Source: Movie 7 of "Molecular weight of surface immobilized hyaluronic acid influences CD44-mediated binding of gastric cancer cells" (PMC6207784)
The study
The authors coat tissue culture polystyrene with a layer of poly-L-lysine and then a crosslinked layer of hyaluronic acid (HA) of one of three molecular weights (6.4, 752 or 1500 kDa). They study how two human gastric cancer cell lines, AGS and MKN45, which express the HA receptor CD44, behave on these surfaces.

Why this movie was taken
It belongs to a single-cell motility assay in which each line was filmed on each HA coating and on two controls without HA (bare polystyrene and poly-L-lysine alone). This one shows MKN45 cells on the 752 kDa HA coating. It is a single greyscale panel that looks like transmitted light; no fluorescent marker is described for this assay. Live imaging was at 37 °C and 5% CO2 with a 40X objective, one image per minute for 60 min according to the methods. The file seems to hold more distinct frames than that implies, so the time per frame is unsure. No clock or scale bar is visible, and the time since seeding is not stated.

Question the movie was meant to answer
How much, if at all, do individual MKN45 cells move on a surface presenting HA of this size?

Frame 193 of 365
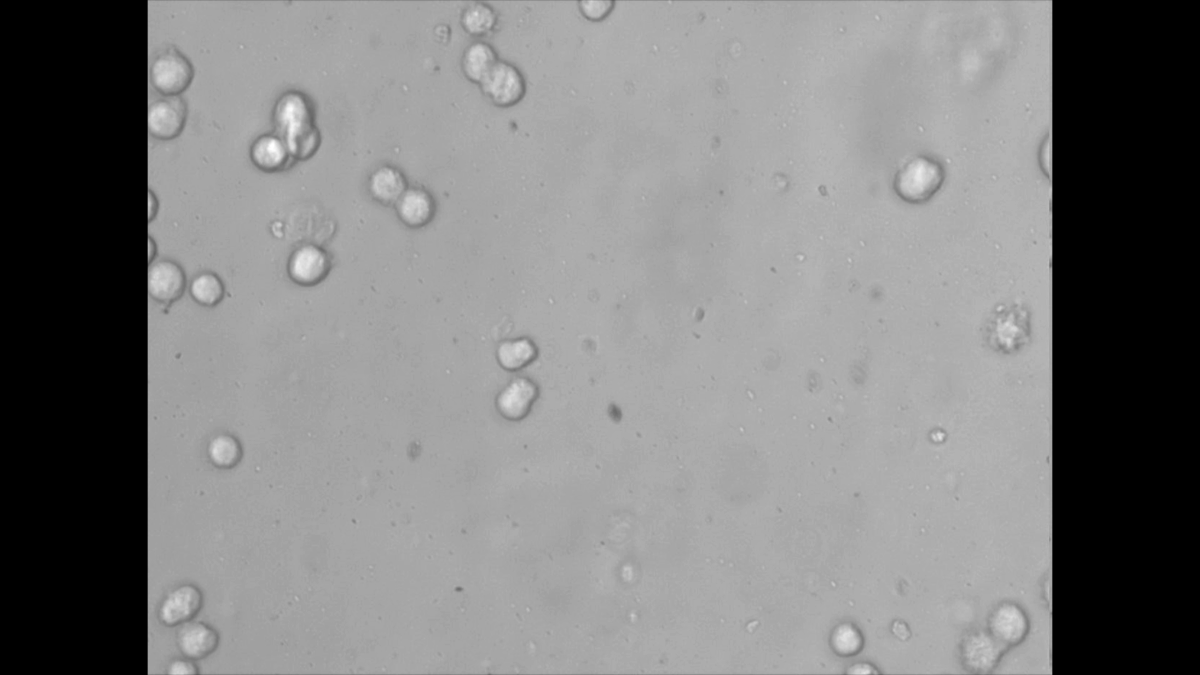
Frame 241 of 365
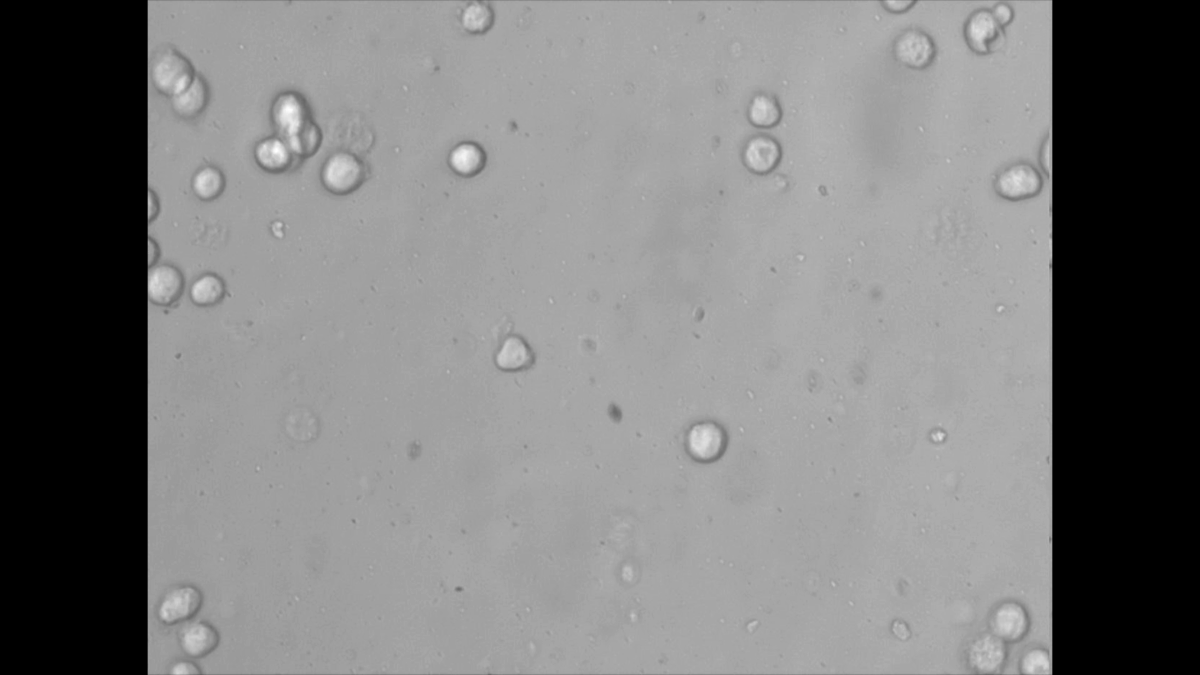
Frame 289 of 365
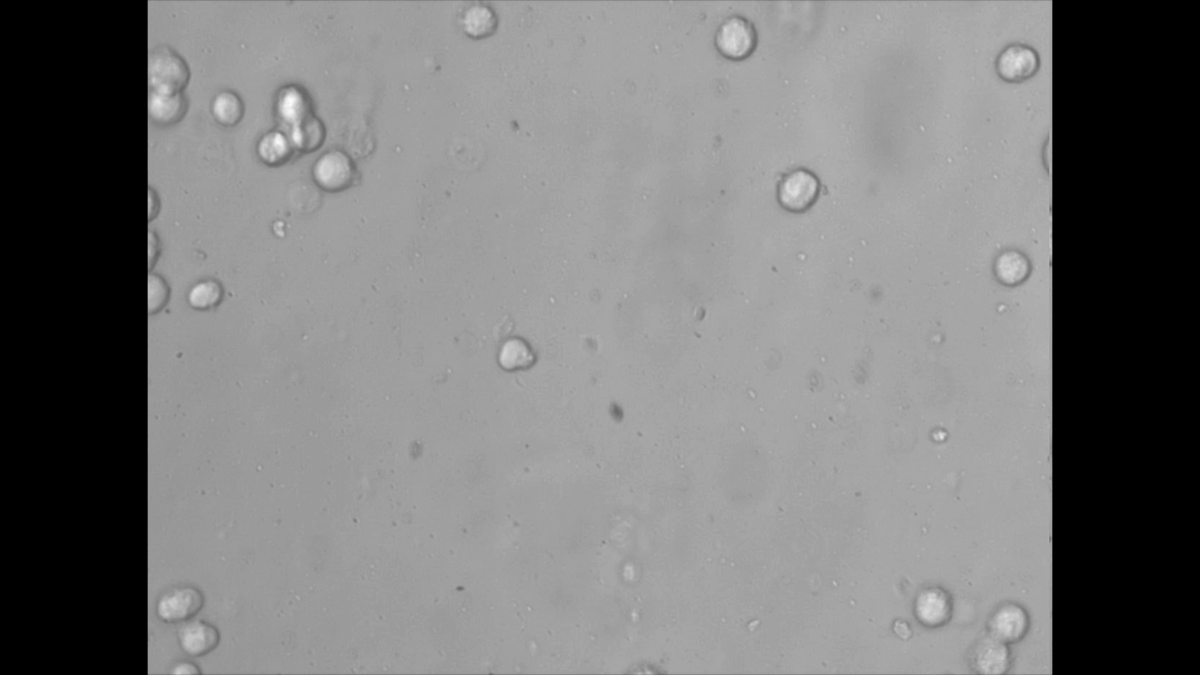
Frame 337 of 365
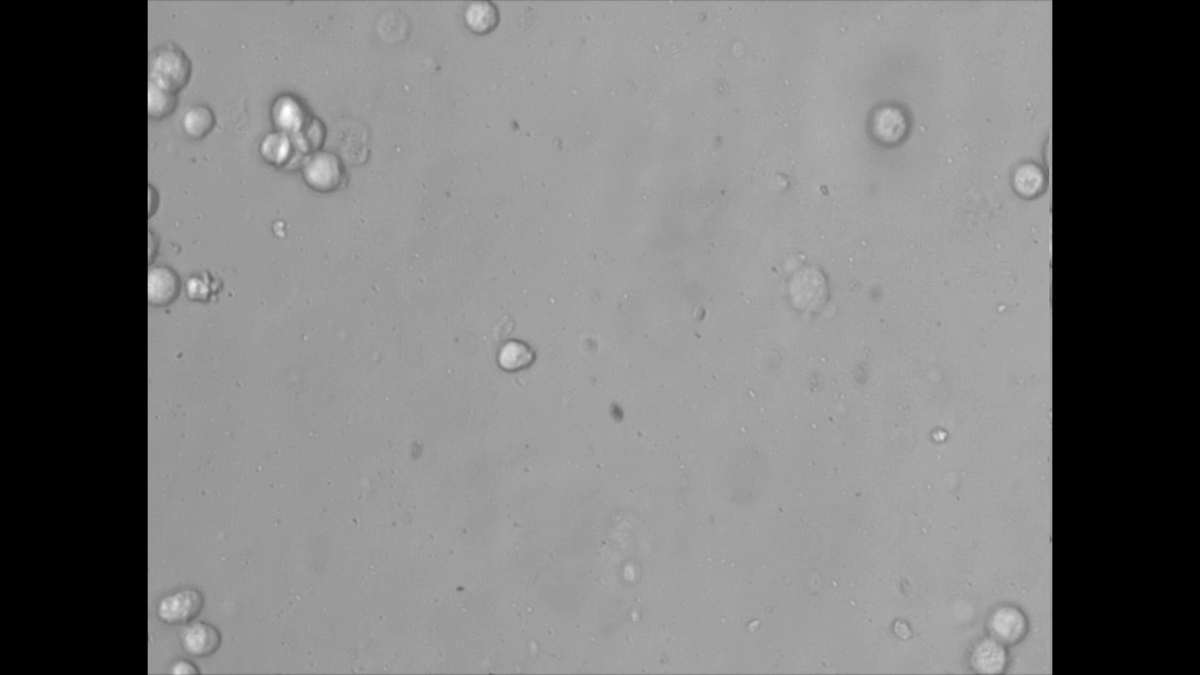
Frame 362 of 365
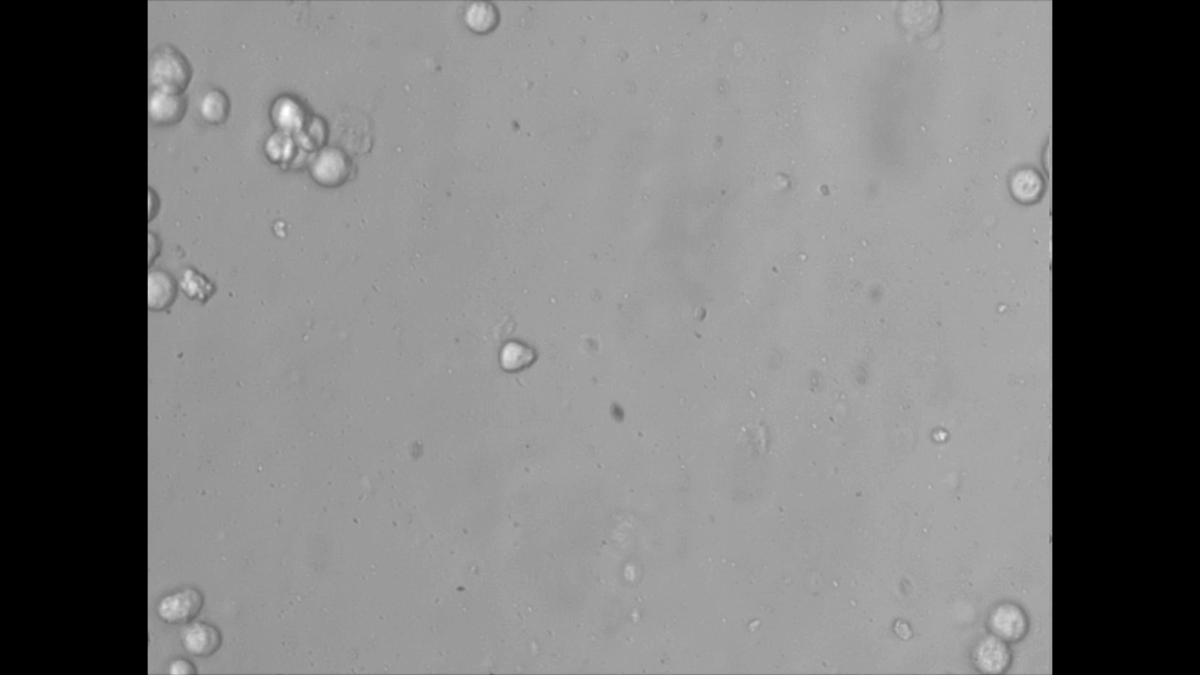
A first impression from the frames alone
A round cell moves about one diameter against the stream, then turns back. Seen: after arriving, the cell comes close to the cluster by about frame 269. It then moves away from the cluster with an upstream component until about frame 320, and drifts back by 362. Measured against the fixed C-shaped debris, the retreat is roughly 1 to 1.3 of its diameters over about 8 min. It looks progressive across sampled frames. Free cells elsewhere go the other way in this period, and a ghost body near the cluster moves away on the opposite side. Inference: this is the best candidate in the movie for motion that is not simple drift. It could be bleb- or cortex-driven movement without a lamellipodium, recoil on a membrane tether, or an eddy beside the cluster. The summary's claim that no cell crawls depends on which is true.

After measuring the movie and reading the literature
A floating cell's turn-back probably follows local liquid flow
One round cancer cell drifts back by a little more than its own width, and because a loose fragment beside it turns back in the same minutes, shifting liquid is a likelier explanation than the cell moving itself.

The tests that would settle this, namely beads in the gap, flow suppressed and inhibitors, cannot be run on a film. What can be tested is whether loose debris nearby takes the cell's path, and that came out mixed.

The movement itself is real. One small round MKN45 cell, the only one in this gap, nears a stuck cluster of three, retreats and returns. The film holds 61 distinct images, about one per minute. After alignment a fixed piece of debris does not move in 21 of 21 images, while the cell goes back 44 px in six minutes, 1.3-1.75 of its diameters, and later returns 32 px. Free cells in the right half of the field move the opposite way. Nearest approach is at frames 268-285 and the leftmost point is about frame 345, slightly different from the first reading.

Does this need the cell to move itself? Probably not. A faint fragment enters the same gap and turns back with the cell, at the same minutes (1 of 3 loose bodies there; 15 steps, r = 0.43, p = 0.02). All three loose bodies and the cell drift left between images 48 and 53, and all four go down between 49 and 51, though I chose those windows after seeing the tracks. Meanwhile the wider stream slows and swings in direction. The cell stays round, with no visible bleb or tether.

Several measurements go the other way. The two dark specks match the cell weakly or not at all step by step (p = 0.07 and 0.61). The cell does not follow the main stream (r = -0.10) or its large neighbour (r = -0.32). A round ghost body below the cluster moves right while the cell moves left. The fragment goes back less far than the cell, 27 px, and is then swept off while the cell stays. It also sits so close, 33-47 px, that the two may touch.

I therefore put passive carriage at about 75%, a thin tether or brief contact at 17%, and self-movement at 6%. The path is seen; its cause is untested, and the claim covers this one cell only. MKN45 cells can move by blebbing, but the published case is drug-treated cells in 3D gel with obvious blebs. Work on true cell swimming relied on blocking myosin and on shape changes, neither available here. Automatic tracks flag turn-backs in three of five other movies, not verified one by one.

The paper does not report this event. Fig. 6 and Fig. S5 treat displacement as migration. The finding is most likely an ordinary drift artefact.

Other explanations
Recoil on a thin tether, or intermittent contact with the edge pair, the surface or the fragment (about 17%): FOR, the cell lies close to the pair's lower member at about 53-57, loiters where the fragment is swept off, and the fragment is within 33-47 px; AGAINST, no strand is visible and specks A and B drift left too. Not excluded at this resolution.
Bleb- or cortex-driven self-movement (about 6%): FOR, motion opposes the right-field stream, and 1 neighbour blebs strongly from about image 49; AGAINST, that neighbour shifts less than 10 px, this cell is round and bleb-free, and loose debris turns too. Cortical swimming without large shape change is not excluded.
Eddy made by the cluster: a sub-type of passive carriage, inside the 75%. The ghost going right while the cell goes left fits flow dividing near the cluster, but no flow map exists.
Brownian motion (about 1%): a 15 um cell (size assumed) would diffuse about 6-10 px in 6 min, not 44 (estimate, not measured).
Stage jitter or registration (under 1%): fixed debris is still.

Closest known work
PMC6207784 (source, passages and figures opened): same cells and assay; reports displacement as migration, not this turn-back.
PMC3522013 (passages opened), nearest for the cell type: MKN45 cells move by blebs, but in 3D Matrigel after 15 uM vincristine with visible blebs. Here: 2D HA surface, no drug described, no visible bleb.
PMC12148041 (passages opened), nearest for the question: fly fat body cells swim unattached; the authors argue against passive flow because neighbours move independently and because blocking myosin II slows them 50-64%, and they link swimming to cell deformation. Here no perturbation exists and no deformation is seen.
PMC3212573 (abstract opening only): amoebae swim with pseudopods.
No paper on convective drift of loosely held cells was found. Left as new: nothing of biological substance; only that this one track should not be counted as crawling.

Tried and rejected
Stage drift: rejected. Repeated frames: about 6 copies of each image, 61 evenly spaced distinct images. First registration locked on the black frame border and was redone. Threshold segmentation failed near the bright left edge (axis ratios 1.3-4.0); template tracking used instead. The large neighbour as a flow tracer looked synchronous by eye but failed. Speck A at images 57-58 is below detection (signal 0.6-0.9) and was dropped from checks. Stuck or blebbing neighbours also share some jitter with the cell (cluster top r = 0.17, p = 0.14; blebbing cell r = 0.28, p = 0.06). The round ghost gave r = 0.26, p = 0.18, n = 10, with weak template scores (0.36-0.87). A check stopped on a script error; the remaining tests were run in a check except specks B against the others.

